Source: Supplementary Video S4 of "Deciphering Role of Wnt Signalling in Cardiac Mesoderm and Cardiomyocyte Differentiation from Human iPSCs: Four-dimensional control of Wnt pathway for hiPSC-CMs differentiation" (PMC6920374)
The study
The authors turn human induced pluripotent stem cells (hiPSCs) into cardiomyocytes by first activating Wnt signalling with the GSK3β inhibitor CHIR99021 (a high dose for 24 h, then a lower or zero dose for 48 h) and then blocking it with IWR1. They vary the CHIR dose, insulin and the culture format.

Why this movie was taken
It belongs to a pair comparing cultures differentiated with insulin (Video S3) and without it (this one). In the insulin tests, 1 µg/mL was added or left out during the first 24 h, with 10 µM CHIR. These experiments used cell monolayers. The frames are a single panel that looks like transmitted light, with no fluorescent marker and no printed labels. The exact CHIR maintenance dose, hiPSC line, day of differentiation, magnification, frame interval and scale are not given. The movie has 186 frames. The match to S4 comes from the caption and file order; the main text cites S3 and S4 together.

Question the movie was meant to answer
What do cells differentiated without insulin look like, and is there any movement in the culture; if so, where and with what pattern over time?

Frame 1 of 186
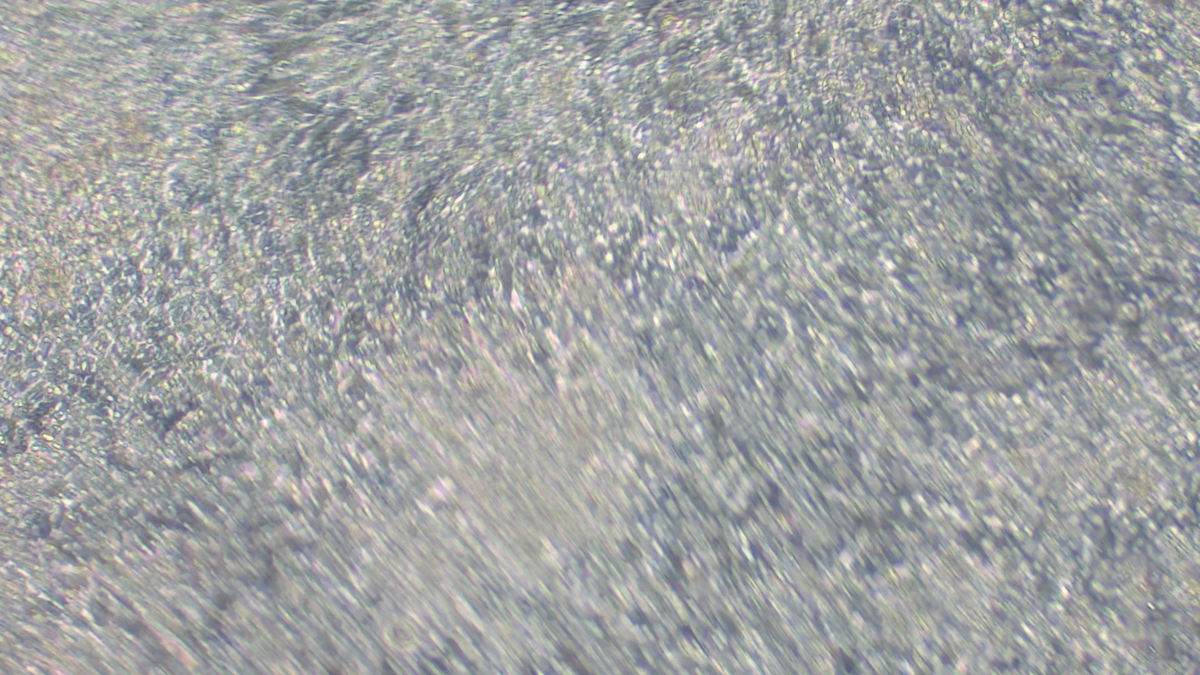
This dense hiPSC-derived sheet has been pushed toward heart muscle. CHIR99021 blocks GSK3β, so β-catenin accumulates and drives the cells into mesoderm, and IWR1 later shuts Wnt off so that cardiac mesoderm can become cardiomyocytes. Insulin bears on the first step: in other hPSC work, insulin signalling through PI3K/Akt early in differentiation disfavours cardiac mesoderm, so leaving it out should help. If cardiomyocytes have formed, each depolarisation lets Ca²⁺ in, triggers release from the sarcoplasmic reticulum and shortens the sarcomeres; gap junctions pass the excitation on, so neighbours contract together and tug on passive cells. The movie asks whether this culture does that.

For now, the cells form a crowded, continuous sheet with no bare gaps, probably several cells thick in places. Their bright, refractile texture is compact and granular in one part, bends into arcs nearby, and becomes long, parallel streaks across a broad neighbouring territory. Those streaks could be elongated, aligned cells, or tissue smeared by a contraction during the exposure; if they shorten into grains and return, motion is the better reading. One unlabelled frame establishes neither beating nor cardiomyocyte identity, and the insulin effect needs the paired culture.

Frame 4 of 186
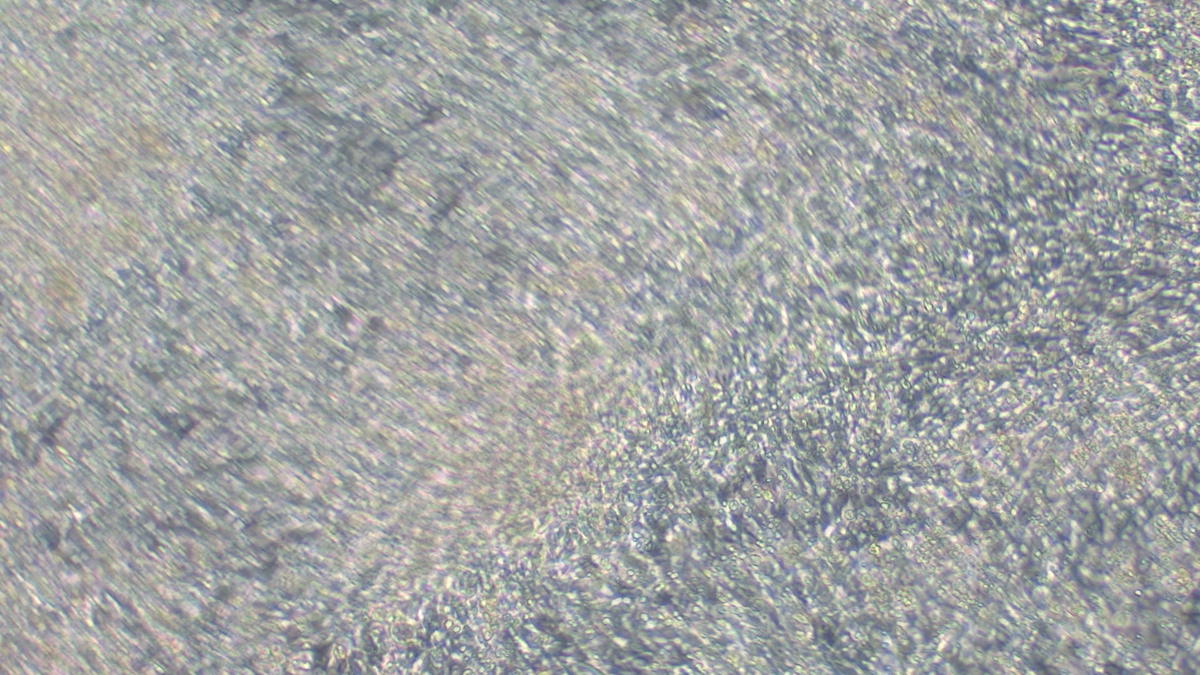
The sheet is moving: its cells are probably nearing the end of one stroke of a beat and starting the return, with a regional lag. In the territory that was streaked, the texture resolves into small rounded grains while the same landmarks shift toward the initially granular region, slow down and nearly stop; some nearer that region begin to drift back. Meanwhile the originally granular cells blur into streaks. The crisp band between them, where tissue is momentarily almost still, sweeps across the sheet frame by frame. This settles the earlier question: most of the streaking was motion smear rather than elongated, aligned cells.

Such an ordered reversal, differing between regions, argues against a simple stage shift. It fits cardiomyocytes exciting one another through gap junctions, with mechanical pulling also spreading the motion. Whether this stroke is shortening or relaxation remains unclear, and a repeat is needed to establish rhythm.

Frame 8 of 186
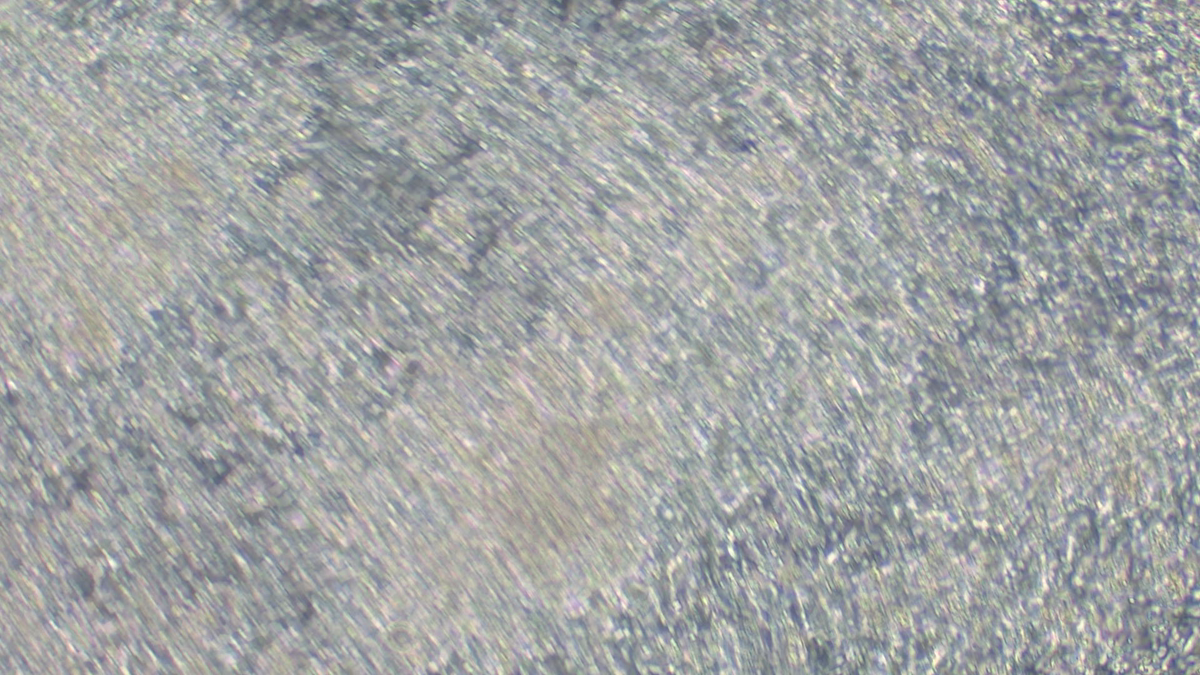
The reversal has now recruited nearly the whole sheet, so its cells are being carried together on one coordinated stroke. The originally granular cells move steadily toward the formerly streaked territory, with their largest step at the end, though a dropped frame could exaggerate that step. The crisp, momentarily still band breaks up as the cells there blur into streaks, leaving the clearest grains in the far, slower-moving part of the sheet.

Because the cells behind travel much farther than those ahead, the tissue between them must be narrowing along this path. That fits cardiomyocytes there shortening through actin–myosin cross-bridges and towing their neighbours, but recoil of tissue stretched in the previous stroke would also narrow it. Streaks that turn from oblique to steep across the sheet show that the pull varies in direction as well as strength, unlike a rigid stage shift. No full cycle has closed, so rhythm remains unproven.

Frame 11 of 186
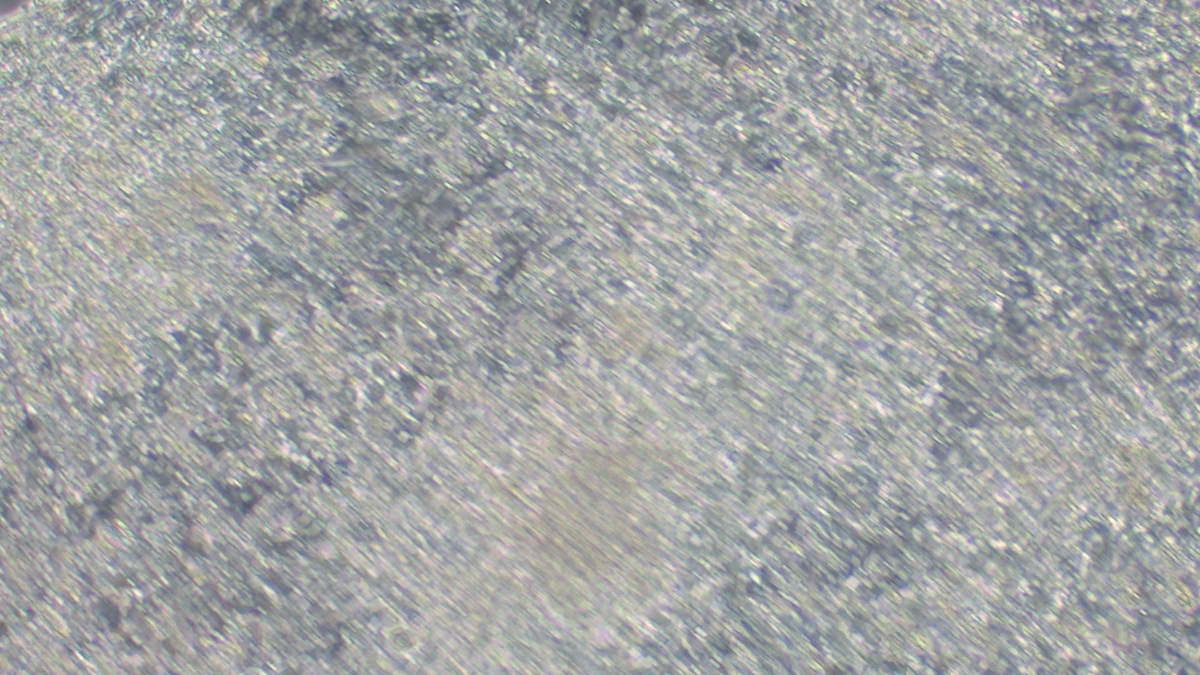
The stroke is still running in the same overall direction, but its fastest phase is passing to the far end of the sheet. At the outer margin of the originally granular territory, cells sharpen from streaks back into fine grains, so they are slowing. The cells in the middle are still being carried along and remain smeared, while the far, previously crisp cells now blur into oblique streaks as they join the motion. This is the handover seen in the earlier reversal, again led by the originally granular side, which fits activation or mechanical pull spreading across the tissue with a delay.

Mid-sheet landmarks still travel somewhat farther than those at the far end, so the tissue between them keeps narrowing. The streaks also turn to a shallower angle, probably because the balance of pull shifts as different cardiomyocyte groups shorten or relax. The landmarks advance smoothly, by nearly equal steps from frame to frame, as expected of a steady recoil or pull rather than of jerky, separate contractions. The cells have not yet turned back, so a rhythm still cannot be claimed.

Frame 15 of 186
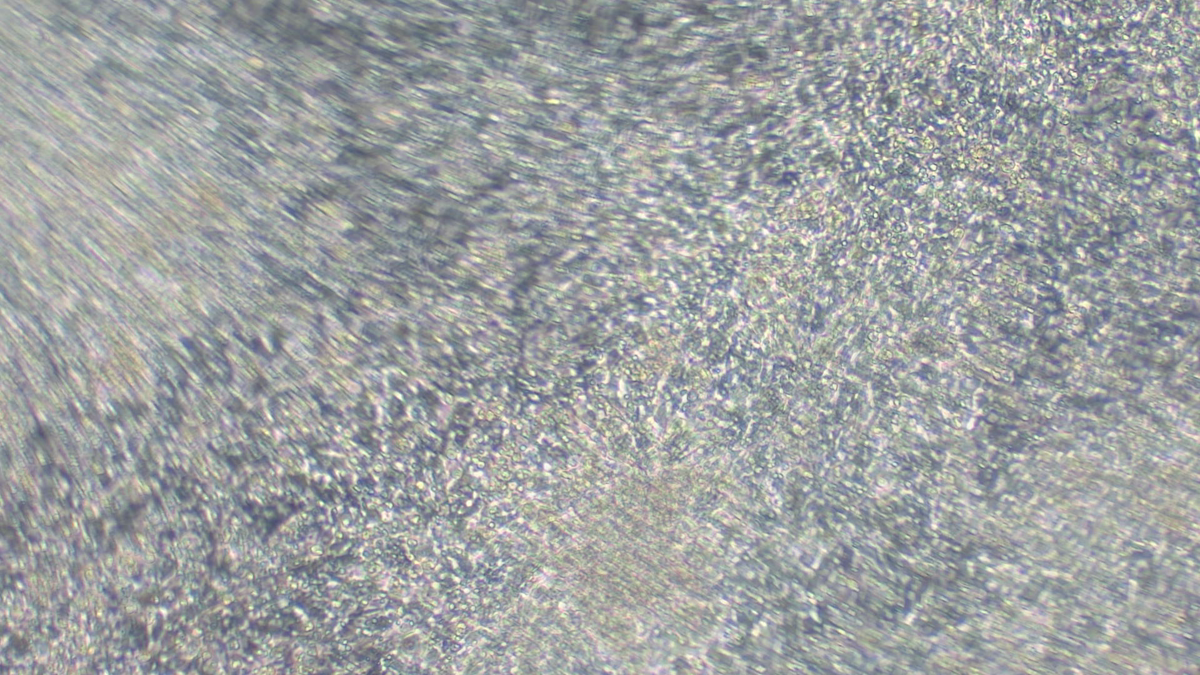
The cells have reached the opposite turning point of their excursion, and the originally granular side is again the first to turn. There the cells come to rest as sharp grains around frame 13, then blur into strong streaks within about two frames as they begin the return. The momentarily still band moves into mid-sheet, where landmarks that had been travelling quickly slow and nearly stop. Cells at the far end stay smeared, still finishing the old stroke.

Both ends of the movement have now been seen, about twelve frames apart, and both reversals spread from the same side. That fits activation, and later relaxation, passing through electrically coupled cardiomyocytes with a delay, although mechanical drag could produce a similar sequence. The whole excursion is large, roughly a tenth of the field's width on the granular side. The new streaks fan out across the sheet, roughly converging toward the outer margin of the granular territory. This is what a contractile focus there would produce, but streaks alone cannot separate pull from release. A second reversal suggests beating, but regular rhythm still needs repeated cycles.

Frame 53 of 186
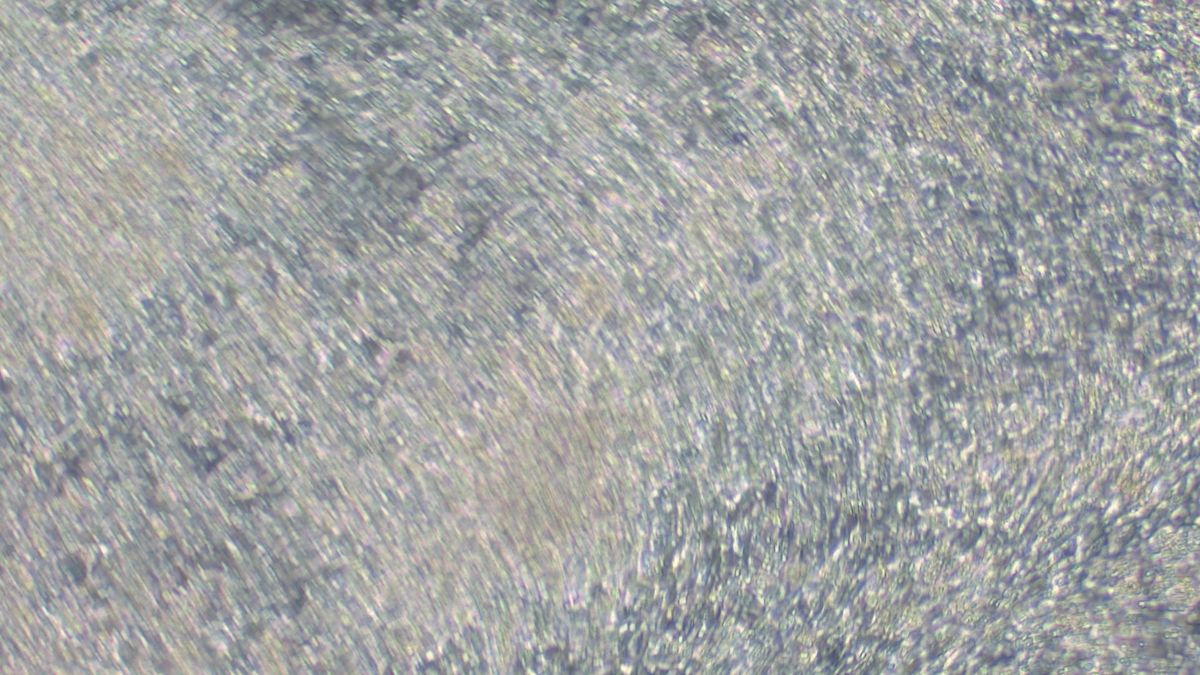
The sheet is beating repeatedly: after further cycles, the same two reversals recur in the same order, each starting in the originally granular territory and sweeping to the far end. The tissue springs back without net displacement or tearing, and cardiomyocytes probably supply the force, with stretched cells and matrix helping restore position.

The strokes differ in speed. Movement toward the originally granular territory is quick, smearing almost every cell at its peak and lasting four to six frames between mid-sheet reversals. The opposite stroke earlier took about twelve, and the present one is roughly half done near the granular side but just starting at the far end. A fast pull and slower return suggest shortening toward that territory, followed by relaxation. The stroke at frames 8–11 was therefore more likely recoil than contraction.

Successive beats are not identical. The pull ending near frame 20 stops short of the one near 32, and the return near 28 stops short of those near 14 and 42, most clearly at the far end. Alternation of calcium release or of the pause between beats could do this, but more beats are needed.

Streaks steepen during the return, and the cells follow loops rather than one line, probably because delayed neighbours alter the pull. Cells made without insulin can evidently beat; whether they do so better needs the paired culture.

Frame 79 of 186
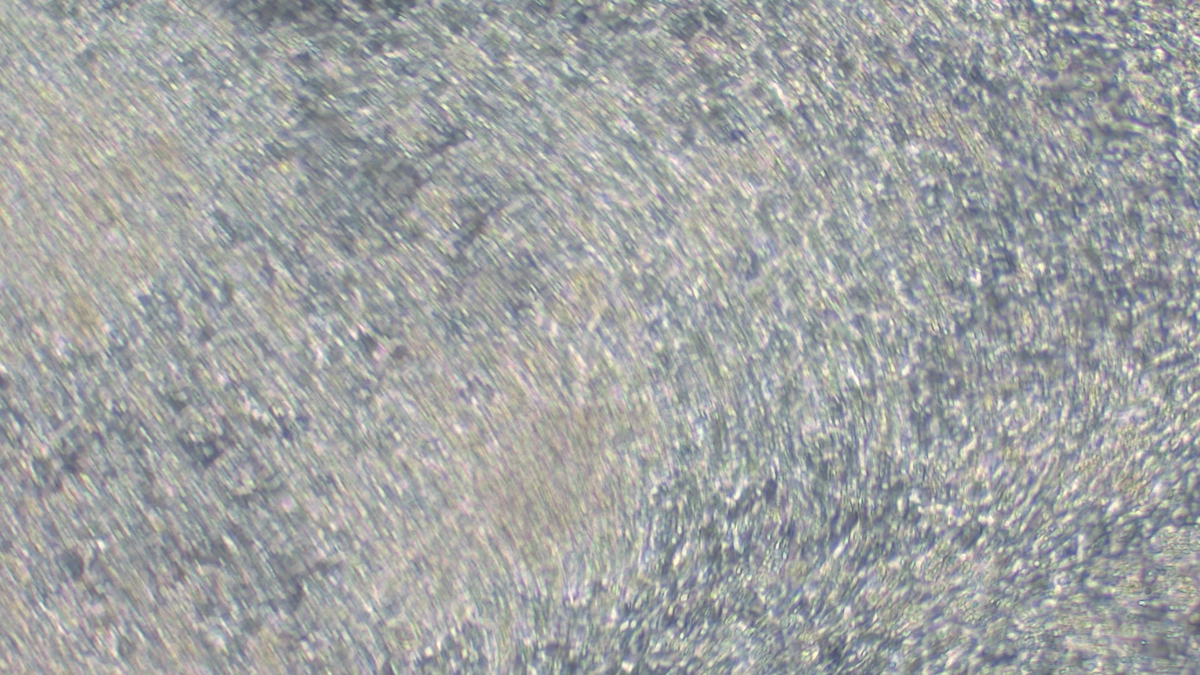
The culture keeps beating, and its beats now clearly come in pairs. Two cycles after frame 53 the same landmarks lie almost exactly where they were, again in the slower return, whereas one cycle after it they had started from a deeper pull and gone on to a fuller return. A full return is followed by a pull that stops short, and a short return by a deeper pull. Recovery over each pair is complete, with no visible drift, tear or loss of excursion. Alternation of this kind fits either calcium release that differs from beat to beat or slightly alternating pauses, as pacemaking cardiomyocytes can produce. Beats take about 12–14 frames here, but around frames 63–69 cells take steps twice as long for the same motion smear, so frames were probably skipped and the count is a poor clock.

The latest beat also suggests where the force arises. The originally granular cells set off on the quick stroke while cells at the far end are still nearly at rest, and follow about two frames later. The sheet between them must therefore be stretched, so the main contractile focus is probably at or beyond the granular margin, towing much of this tissue. Far-end cells may be passive or contract later; a calcium or voltage reporter could tell.

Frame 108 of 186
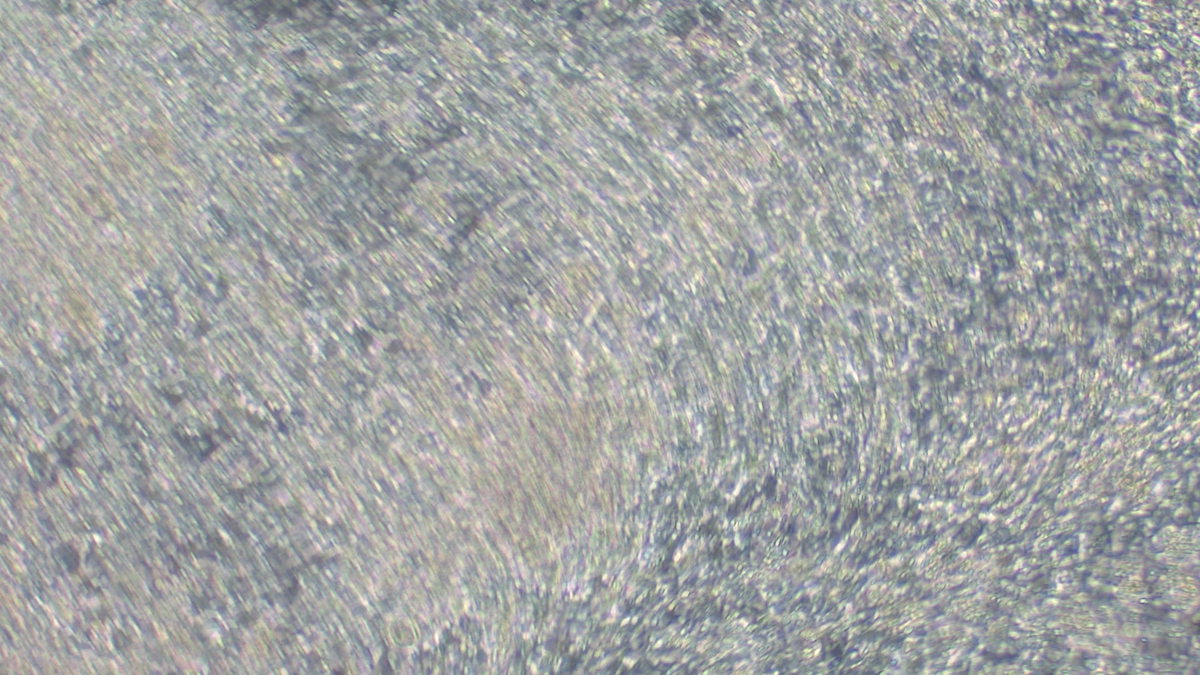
The culture keeps beating without visible fatigue, and the paired pattern continues: the pull ending near frame 93 goes deeper than the one near 105, and the return near 101 is fuller than the one near 87. The cells are again in the slow return, with no lasting shift or tear. The two latest returns look different in length, one filling most of frames 75–87 and the next only 94–101. Cells are smeared about equally in both, however, while their steps are about twice as large in the second, so frames were probably skipped and the cells did not speed up. The interval between beats is therefore likely much steadier than the frame count.

The latest quick stroke also follows the earlier sequence. Cells on the originally granular side rush off while the far end is nearly still, then come to rest while the middle and far end are still catching up. The tissue is therefore first stretched, then narrowed. A lag of two to three frames marks both reversals, a sizeable part of a beat. Electrical spread is too quick for that: other hiPSC-cardiomyocyte sheets paced at 1 Hz conducted at about 0.2 m/s, crossing a millimetre in some 5 ms (PMC7511828). Viscoelastic drag on towed cells therefore probably contributes.

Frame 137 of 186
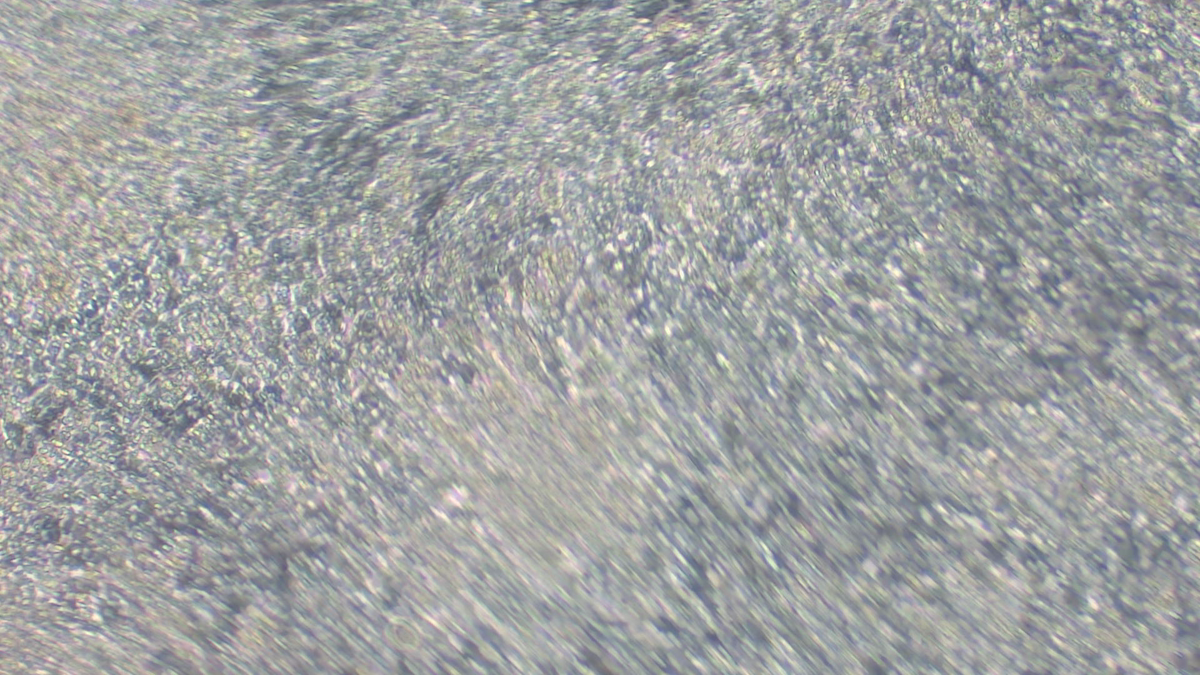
The culture is still beating without lasting change and with its deep and shallow beats still alternating. Two beats after the shallow pull near frame 106, the sheet ends another shallow pull near 137 in almost the same place, with a deeper one near 122 between them. These beats fill 15–16 frames each, but this does not show slowing. From about frame 112 to 126 cells move by the short, smooth steps expected from their smear, so this stretch is shown nearly complete, including the pause before the pull and a quick stroke spread over about six frames. The pull around 134–136 crosses the same distance in about three frames with similar smear, so frames were probably skipped there. Slower depolarisation or cooling is not needed to explain the counts.

From about frame 134 the originally granular cells pull away while much of the sheet beside them is almost still, and by 137 their outer margin has begun the return while far-end cells are still being towed. The sheet keeps its attachment and elastic recovery.

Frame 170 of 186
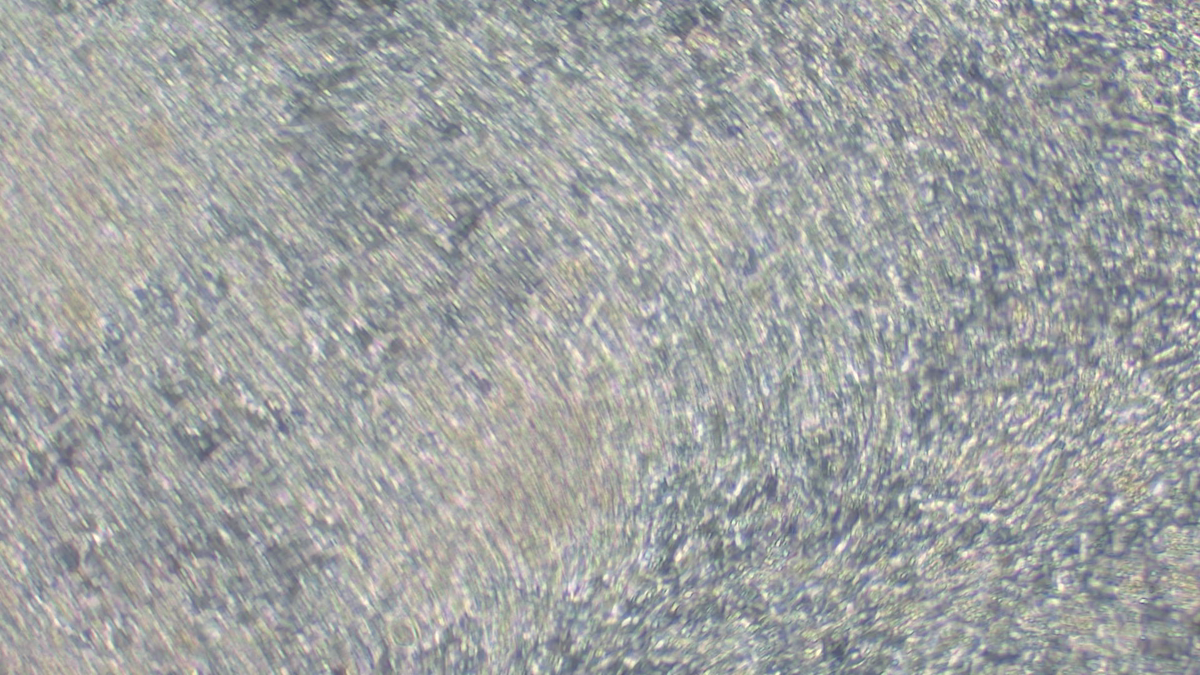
The insulin-free sheet is still beating at what is probably an unchanged pace. The cells repeat frame 137's stage at about frame 168, two beats later, with landmarks in practically the same places. The two beats between them fill very different numbers of frames, about 12 and then 19. In the first the cells take steps twice as long as their smear would predict, while from 149 to 163 they advance by short, even steps. Skipped frames therefore explain most of the difference, and neither slower pacemaking nor slower relaxation is needed. The alternation persists: the pull near 149 goes deeper than those near 137 and 168, and the return near 162 is fuller than the one near 145.

The latest quick stroke takes about five frames, from the granular cells setting off after frame 162 to their near-stop around 167.

The granular cells settle by about 160–162, but far-end cells are still drifting back when the next pull begins by 163. The sheet thus has no shared rest, supporting viscoelastic drag on towed tissue. No lasting shift or tear appears.

